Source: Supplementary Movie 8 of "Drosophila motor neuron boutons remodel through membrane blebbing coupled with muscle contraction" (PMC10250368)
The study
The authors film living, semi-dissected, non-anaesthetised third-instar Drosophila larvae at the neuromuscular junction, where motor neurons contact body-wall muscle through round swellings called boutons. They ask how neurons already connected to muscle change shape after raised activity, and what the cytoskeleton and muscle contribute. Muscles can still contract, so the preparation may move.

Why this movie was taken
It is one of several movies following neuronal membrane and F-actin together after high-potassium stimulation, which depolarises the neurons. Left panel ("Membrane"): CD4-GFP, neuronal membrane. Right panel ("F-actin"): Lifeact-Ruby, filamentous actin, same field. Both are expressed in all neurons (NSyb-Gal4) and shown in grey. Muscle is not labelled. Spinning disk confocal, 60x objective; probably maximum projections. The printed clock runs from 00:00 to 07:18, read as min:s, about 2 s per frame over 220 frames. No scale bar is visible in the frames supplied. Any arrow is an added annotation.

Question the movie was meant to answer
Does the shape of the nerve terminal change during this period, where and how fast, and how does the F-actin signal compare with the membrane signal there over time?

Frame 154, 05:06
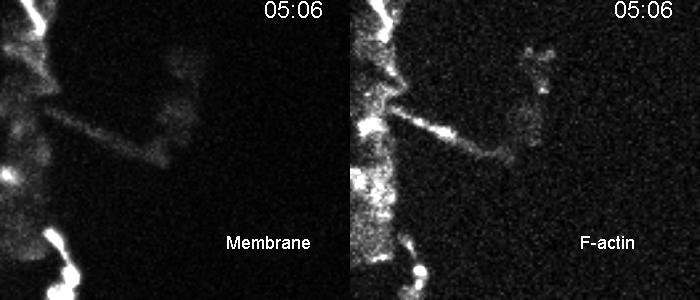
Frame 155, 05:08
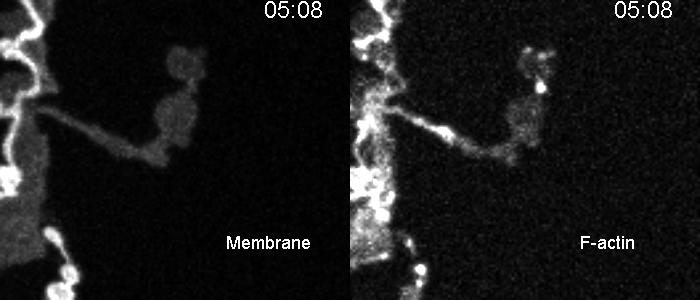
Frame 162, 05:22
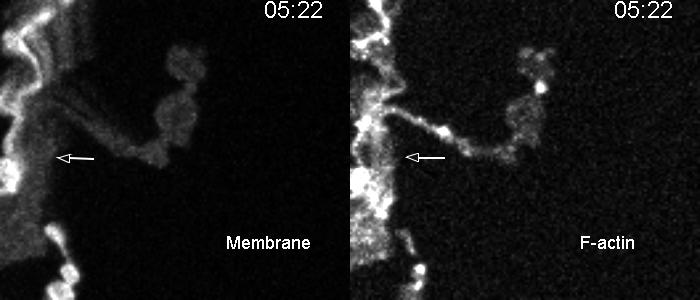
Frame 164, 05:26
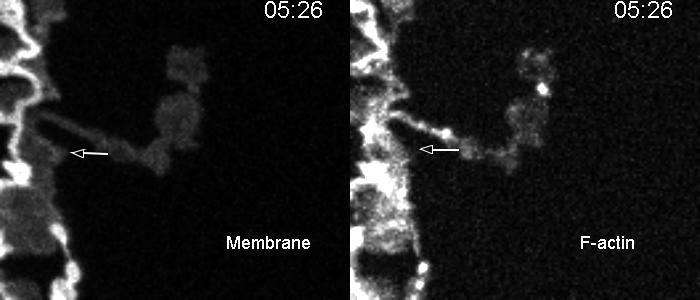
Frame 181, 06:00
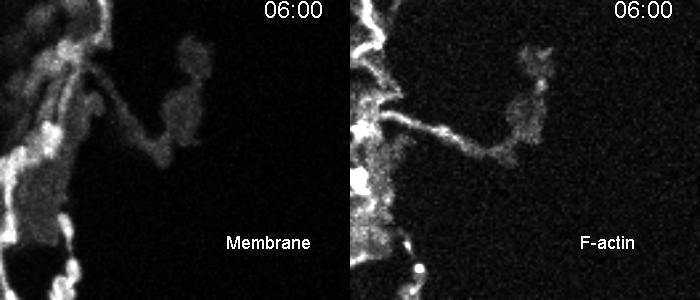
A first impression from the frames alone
Most of the first swelling happens after the lurch, while the terminal is still. The pull begins at 05:22 and has largely reversed by 05:26, when only a small pointed lobe is present. The lobe then becomes a clear two-lobed swelling by 05:36 with little terminal movement. Strain may therefore act as a trigger, for instance by detaching membrane from cortex, after which existing internal pressure or flow inflates the bud for about ten seconds. Direct squeezing during contraction would predict most growth during the pull itself. The notes report the timing but do not separate trigger from driving force.

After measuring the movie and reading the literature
New nerve bump grows as the tug recoils
After a sudden tug on one nerve ending, a new swelling gained roughly a quarter to two thirds of its visible area while the tissue was springing back over about five frames, then stopped when it came to rest; whether force, stored pressure or a change of viewing angle caused this late gain was not tested.

A motor nerve ending in a living larva is jerked sideways, and a swelling appears on it. The first reader thought the swelling grew mostly after the jerk, in still tissue, so that strain pulls a trigger and stored pressure does the work.

First, what cannot be tested. Muscle is unlabelled, the images are projections, and no other movie opened (0 of 4) offers a usable lurch. A control also warns of trouble: unchanged distal boutons gain up to 15% in projected area just after the first two lurches while their summed signal and sharpness fall, an effect of pose or focus.

The swelling itself is real: absent before frame 162, clear at 164, persistent afterwards. Its area quadruples, with about 35% of the first step present at 164, 64% at 165, 80% at 166 and all by 168. Other outlines put the share at 164 at 40-80%, so 'most growth comes later' is plausible but not secure.

The tissue is not still, however. At 164 the nearby edge is 8 px from rest, and it returns over the same four or five frames in which the bud enlarges. A second landmark and whole-panel difference agree. With a fixed baseline, the step is complete by 167 and does not grow afterwards. Some early change is rounding, as the tip retreats while the shoulder fills.

Within the movie, 4 of 4 lurches bring an area step, and in 3 of 4 at least 40% of it follows the most displaced usable frame; lurch 4 shows no delayed gain. Lurch 2 had begun before its main pull, and lurch 3 needed a second pull. Of five rest intervals, three are flat and two show slow gain. All this concerns one bud.

I favour contraction and its release forcing out the lobe (0.5), over a lobe coming into view (0.28) or strain-triggered inflation by stored pressure (0.17). These are inferences: nothing here separates trigger from driving force, and Movie 7's bud grows without a visible lurch.

The paper already reports fast budding with contraction and pressure-driven expansion after cortical detachment. Supplementary Fig. 7b plots this event as steps, with a legend about actin. It does not resolve growth within a contraction. Its time label implies about 7.6 s per frame against 2 s on the movie clock, so seconds are uncertain. Load-induced blebbing is known in amoebae. What is left is modest: in one bud, growth continues through recoil and then largely stops.

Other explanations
(1) Pose or projection: part of the lobe formed by 163-164 and then came into view or was less foreshortened. FOR: lobe invisible at peak displacement; tip shortens as shoulder fills; 164 estimate varies from 35 to 80% by outline; distal boutons show a pose or focus effect in the same frames. AGAINST: that effect is +15% and fades, whereas the bud quadruples and keeps its area; membrane signal outside the chord rises from ~13,000 to ~30,000. As the main cause of the gain after 164: 0.28. 
(2) First reader: strain only triggers, and internal pressure inflates after strain ends. FOR: gain outlasts peak displacement by ~4-5 frames in lurch 1; Movie 7's bud grows without a lurch; slow gain in 2 of 5 rest intervals. AGAINST: no fixed-baseline growth after recoil in step 1; all large steps accompany lurches; lurch 4 shows none. A self-limiting inflation of ~5 frames cannot be excluded. 0.17. 
(3) Segmentation or focus alone: 0.05. The lobe is obvious by eye, persists, and a control strip gives <=16 px.

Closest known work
Nearest, opened: PMC10250368 (source, same movie): fast budding with contraction, detachment then pressure-driven expansion, stepwise kymograph. Left as new: only the frame-by-frame area against displacement, showing gain through recoil in 3 of 4 lurches of one bud. PMC6709223 (opened): rapid bouton budding with activity in minutes; no contraction phase in the passages read. PMC7007555 (opened): load raises blebbing in Dictyostelium within 10 s, sustained under load and reversed 8-10 min after removal; counts blebs in amoebae, not one bud after a short pull. PMC12699424, PMC5709380 (abstracts only): bleb models with detachment and expansion. The source's reference 14 (boutons form during contraction) seen only as cited.

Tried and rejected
Signal in a window tied to the process edge was dominated by process movement. First connected-component outline failed at 164 and 173-175; replaced by a seeded outline with arrow masking. Frames 162, 181, 198, 208, 209 (ghosted or merged) and 200 (outline leaked) not used. Branch tracking scored poorly at the lurches. A second growth phase at 172-176 suggested by raw area was rejected: it vanishes with a fixed baseline. A real swelling of the distal boutons after the lurches was considered and rejected, since area rose while summed signal and sharpness fell. My earlier wording that 20-65% of each of the first three gains follows the peak was wrong and is replaced by the per-lurch figures. Four lurches of one bud are not independent replicates.

